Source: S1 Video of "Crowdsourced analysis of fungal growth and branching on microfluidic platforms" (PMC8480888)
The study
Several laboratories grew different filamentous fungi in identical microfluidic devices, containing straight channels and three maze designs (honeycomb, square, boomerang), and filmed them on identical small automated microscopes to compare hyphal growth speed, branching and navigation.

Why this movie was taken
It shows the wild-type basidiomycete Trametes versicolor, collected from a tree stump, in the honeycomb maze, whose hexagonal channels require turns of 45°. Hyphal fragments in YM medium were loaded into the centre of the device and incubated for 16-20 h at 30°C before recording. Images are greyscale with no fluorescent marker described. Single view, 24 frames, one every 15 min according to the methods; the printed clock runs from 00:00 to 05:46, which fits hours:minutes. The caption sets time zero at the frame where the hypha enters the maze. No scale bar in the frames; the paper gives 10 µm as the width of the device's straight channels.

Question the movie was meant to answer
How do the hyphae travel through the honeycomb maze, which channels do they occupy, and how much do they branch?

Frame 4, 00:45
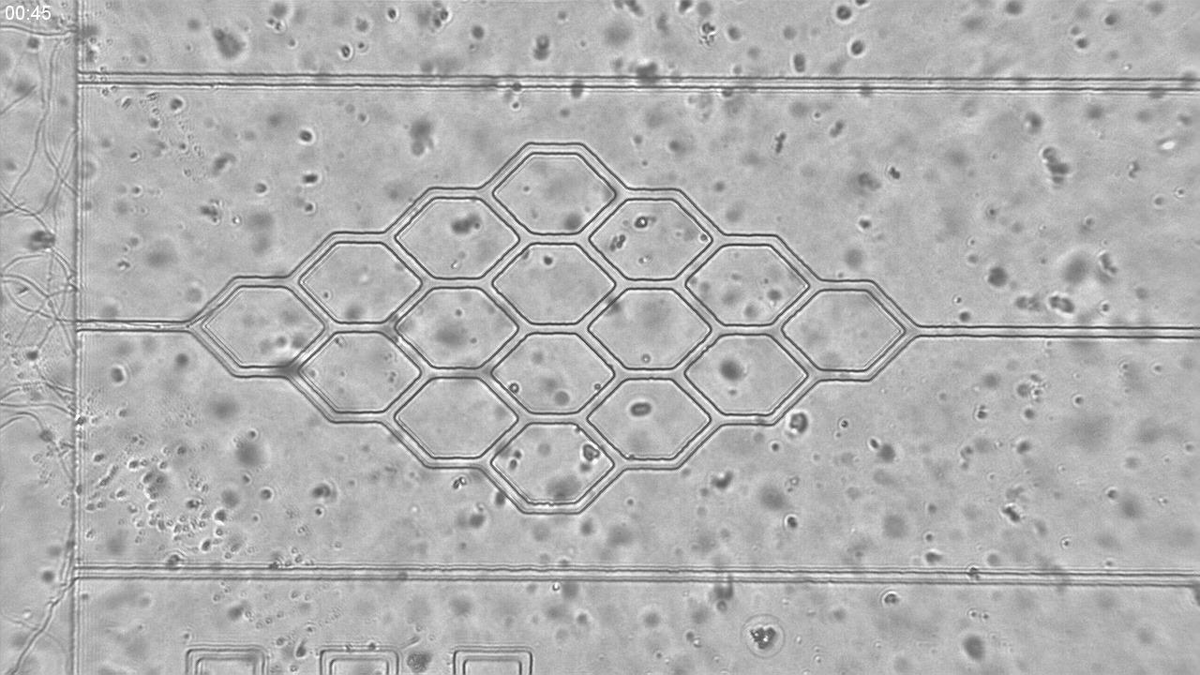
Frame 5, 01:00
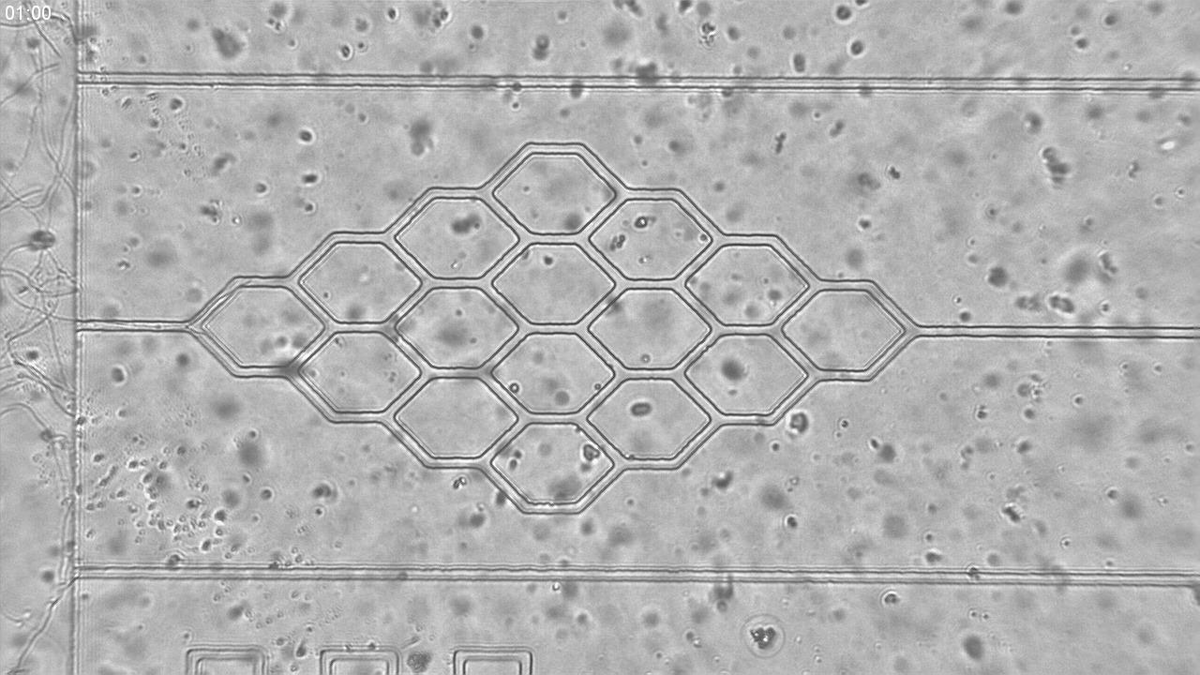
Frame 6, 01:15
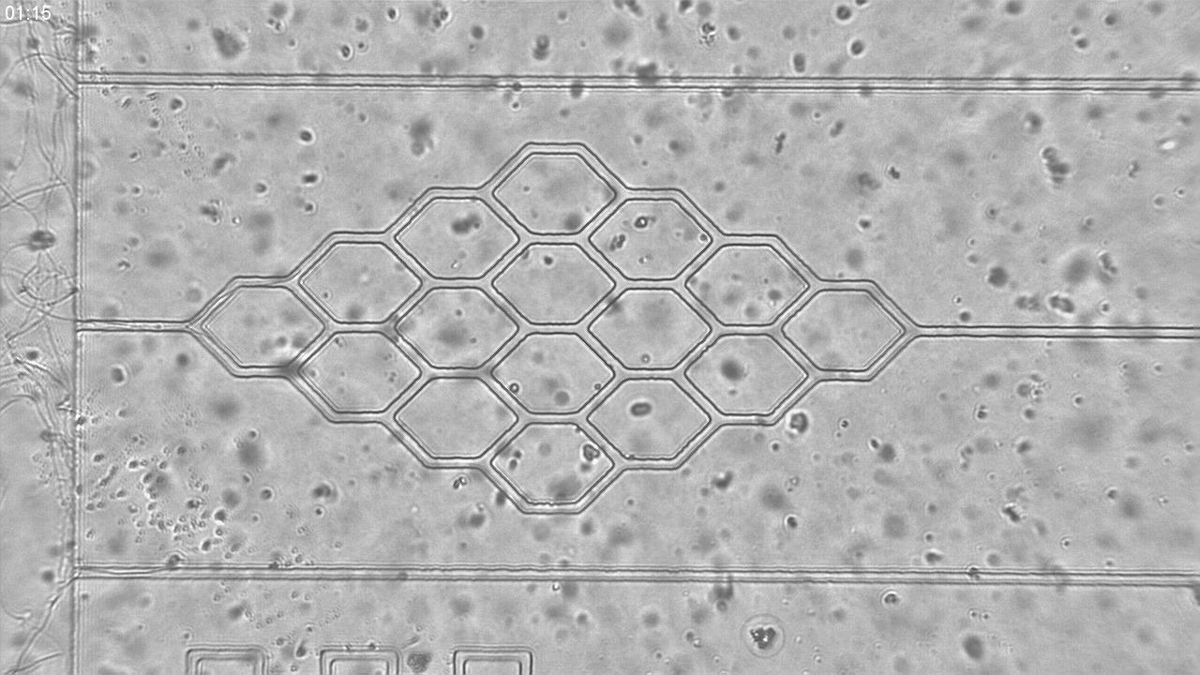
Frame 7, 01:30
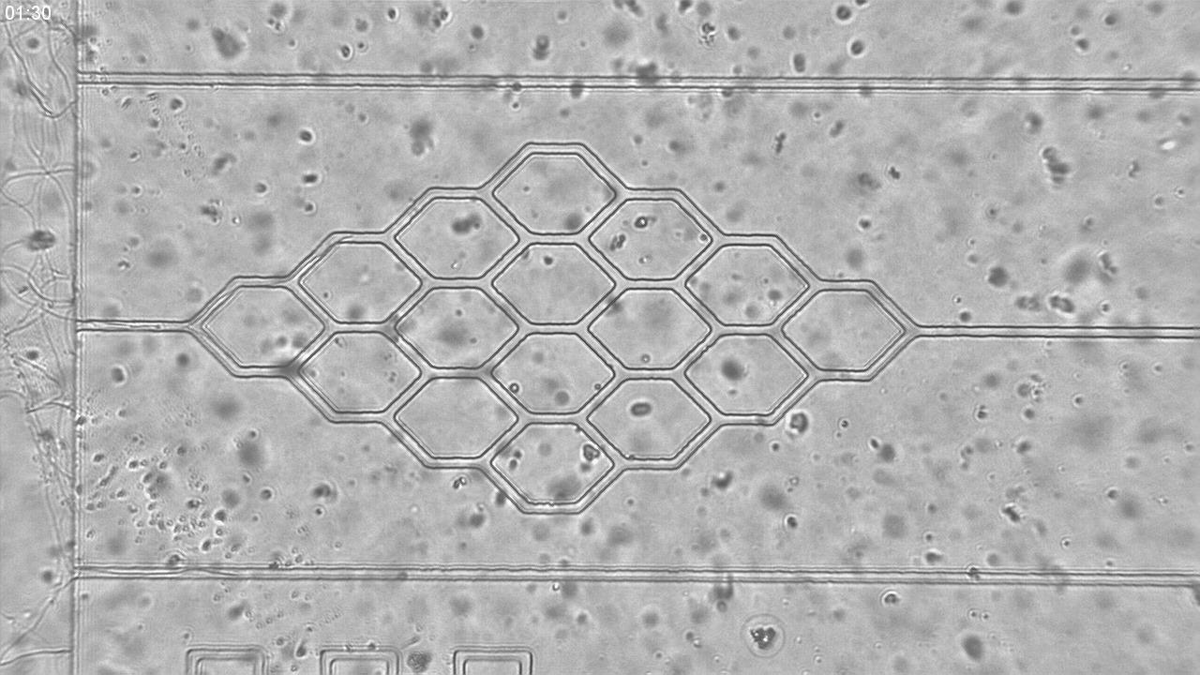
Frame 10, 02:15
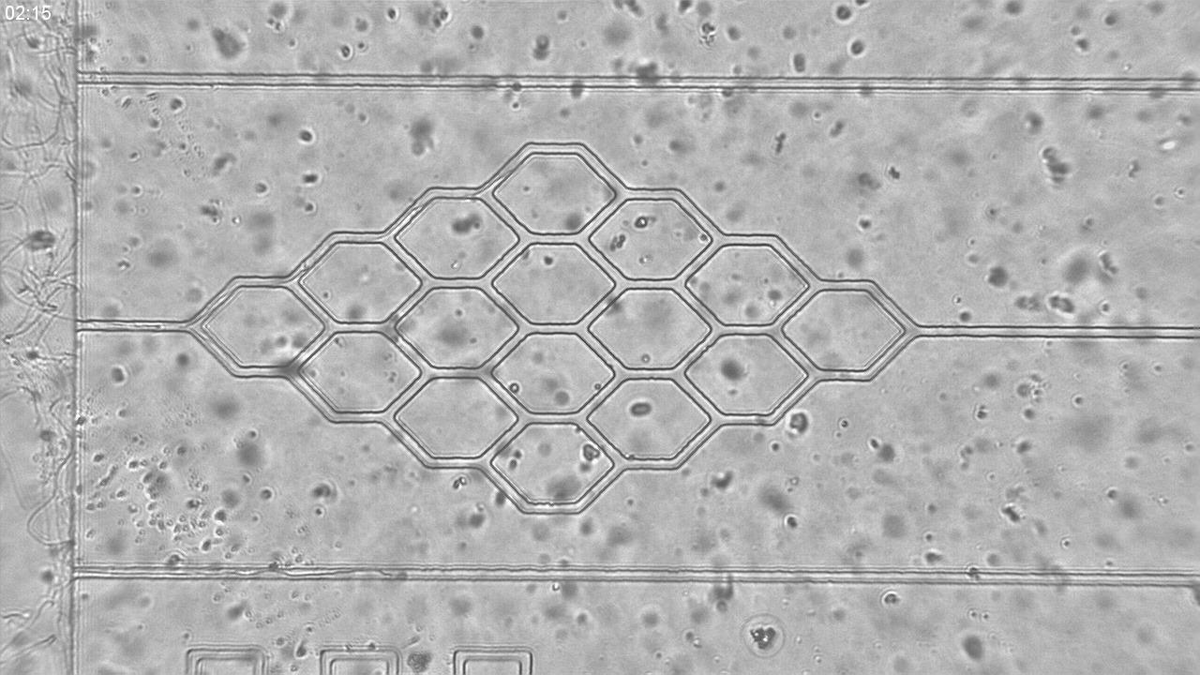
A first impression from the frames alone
Tips resume the heading of their first arm at every equal fork, even when the local slant points to the other arm. Seen: all seven scored choices restored the tip's own first-arm heading (three leader, three lower hypha, one interior branch). At the second junction the leader was slanting toward the downward arm, yet turned up. Known: in Neurospora the Spitzenkörper can preserve heading through deflection (PMC6613077). Inference: a basidiomycete may also store a heading across several forced turns. Simple sliding along the nearer wall does not easily explain the second-junction choice. Against this, the three tips are related, they share one device, and wall contact within the last 15 min before each choice was not resolved.

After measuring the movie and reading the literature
Fungal tips repeat their last turn in mazes
In one honeycomb film all seven fork choices of Trametes tips repeated the side of their earlier arm, as the paper already says in words, but a square-maze film suggests that tips follow their latest turn rather than a stored first direction.

A hypha grows only at its tip. In this honeycomb each diagonal leads into a short horizontal channel that splits into two equal arms. The first reader proposed that Trametes versicolor tips store the direction of their first arm and return to it at each split, even when leaning the other way.

The evidence goes against the stored first direction. Here the first and latest arms always agree, so this film cannot separate them. The square maze of the same fungus can. Four hyphae made 16 scored choices at T-junctions, and 16 of 16 repeated the latest arm. Only 12 of 16 repeated the first arm. The difference is one hypha that entered upward, was forced down at the maze edge, then chose down at four of four junctions. It lingered at a corner first, so a daughter tip may have taken over.

The opposing lean also fails. I measured the lean behind each tip in the last frame before six choices: five lean toward the chosen arm, one is flat and none opposes it. Two of those tips were still far from the fork. The path laid at the second junction dips before rising, so a brief opposite lean cannot be excluded. Hyphae also shift by about 3 pixels after the tip passes in the leader's segments.

The choices themselves are real. Seven of seven repeat the earlier arm: three by the leader, three by a sister hypha going the other way, and one by an interior branch. These are three related tips in one device.

The simplest account is persistence from one turn to the next. The cause is untested: the Spitzenkörper (the vesicle cluster at the tip), wall stiffness and wall contact cannot be told apart here. The rule covers only the T. versicolor tips counted. In Rhizopus stolonifer both arms sprout and one interior tip took the opposite arm. Opposite choices in one device argue against a fixed bias.

The paper already says that T. versicolor kept to the outside channels, 'maintaining the same directional growth', citing this movie. Fig 3A shows a path matching this run and Fig 4A traces it; Figs 1 and 5 add design and escape data. Directional memory is described in Neurospora and in the basidiomycetes Pycnoporus and Armillaria, and hyphal rigidity has been suggested as a cause. What is left is a set of counts for one more species, and one hypha hinting that the latest turn matters most. Filming many tips every 10-30 s, including tips forced to reverse, would test that.

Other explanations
1) A stored first-arm heading kept over several forced turns (first reader). FOR: 7 of 7 here, 12 of 16 in S3, one flat approach. AGAINST: the separating hypha in S3 follows its first arm 0 of 4 times, unless a daughter tip reset it; no opposing slant found. About 8%.
2) Perimeter following. FOR: leader and lower hypha keep to the edge. AGAINST: the interior branch here, and S3 hyphae that take interior staircases. About 5%.
3) Avoidance between sister hyphae. FOR: first two diverge. AGAINST: the interior branch grows toward the lower half; the fourth S3 hypha crosses the first one's path. About 4%.
4) Device, flow or gravity bias. AGAINST: opposite choices at once in one device; S3 is oriented the other way. About 1%.
5) Chance. One-sided p=1/128 for 7 of 7 if independent, which the related tips are not; S3 makes it unlikely. About 2%.

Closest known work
Nearest for this pattern: PMC8480888 (opened, source), same movie; pattern stated in words, not counted per fork.
PMC12109565 (opened, passages): directional memory in P. cinnabarinus, N. crassa and A. mellea in microfluidic networks; same behaviour in other basidiomycetes, other mazes.
PMC6613077 (opened, passages): N. crassa Spitzenkörper keeps the initial direction at acute contact; memory lost at near-orthogonal contact with daughter tips formed. Same behaviour, with mechanism, in an ascomycete.
PMC8163874 (opened, passages): seven basidiomycetes in angled channels; directional memory differs by species, hyphal rigidity suggested. No successive equal forks scored in the passages read.
Left as new: the counts (7 of 7; 16 of 16) and pre-choice slants for T. versicolor, and one hypha suggesting that the latest arm, not the first, sets the side.

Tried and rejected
Opposing slant, from frames before the choice: 0 of 6, though two tips were far from the fork. First-arm against latest-arm rule: tested in S3, 12 of 16 against 16 of 16. Drift, focus and stage jump: not the cause (S3 shifts <=0.2 px). Device bias: rejected. Perimeter following as the whole account: rejected. General rule for fungi: rejected by the R. stolonifer interior tip. Could not be run: Spitzenkörper imaging, faster filming, wall contact at the moment of choice, microtubule disruption. A Trametes microchannel search returned nothing relevant.

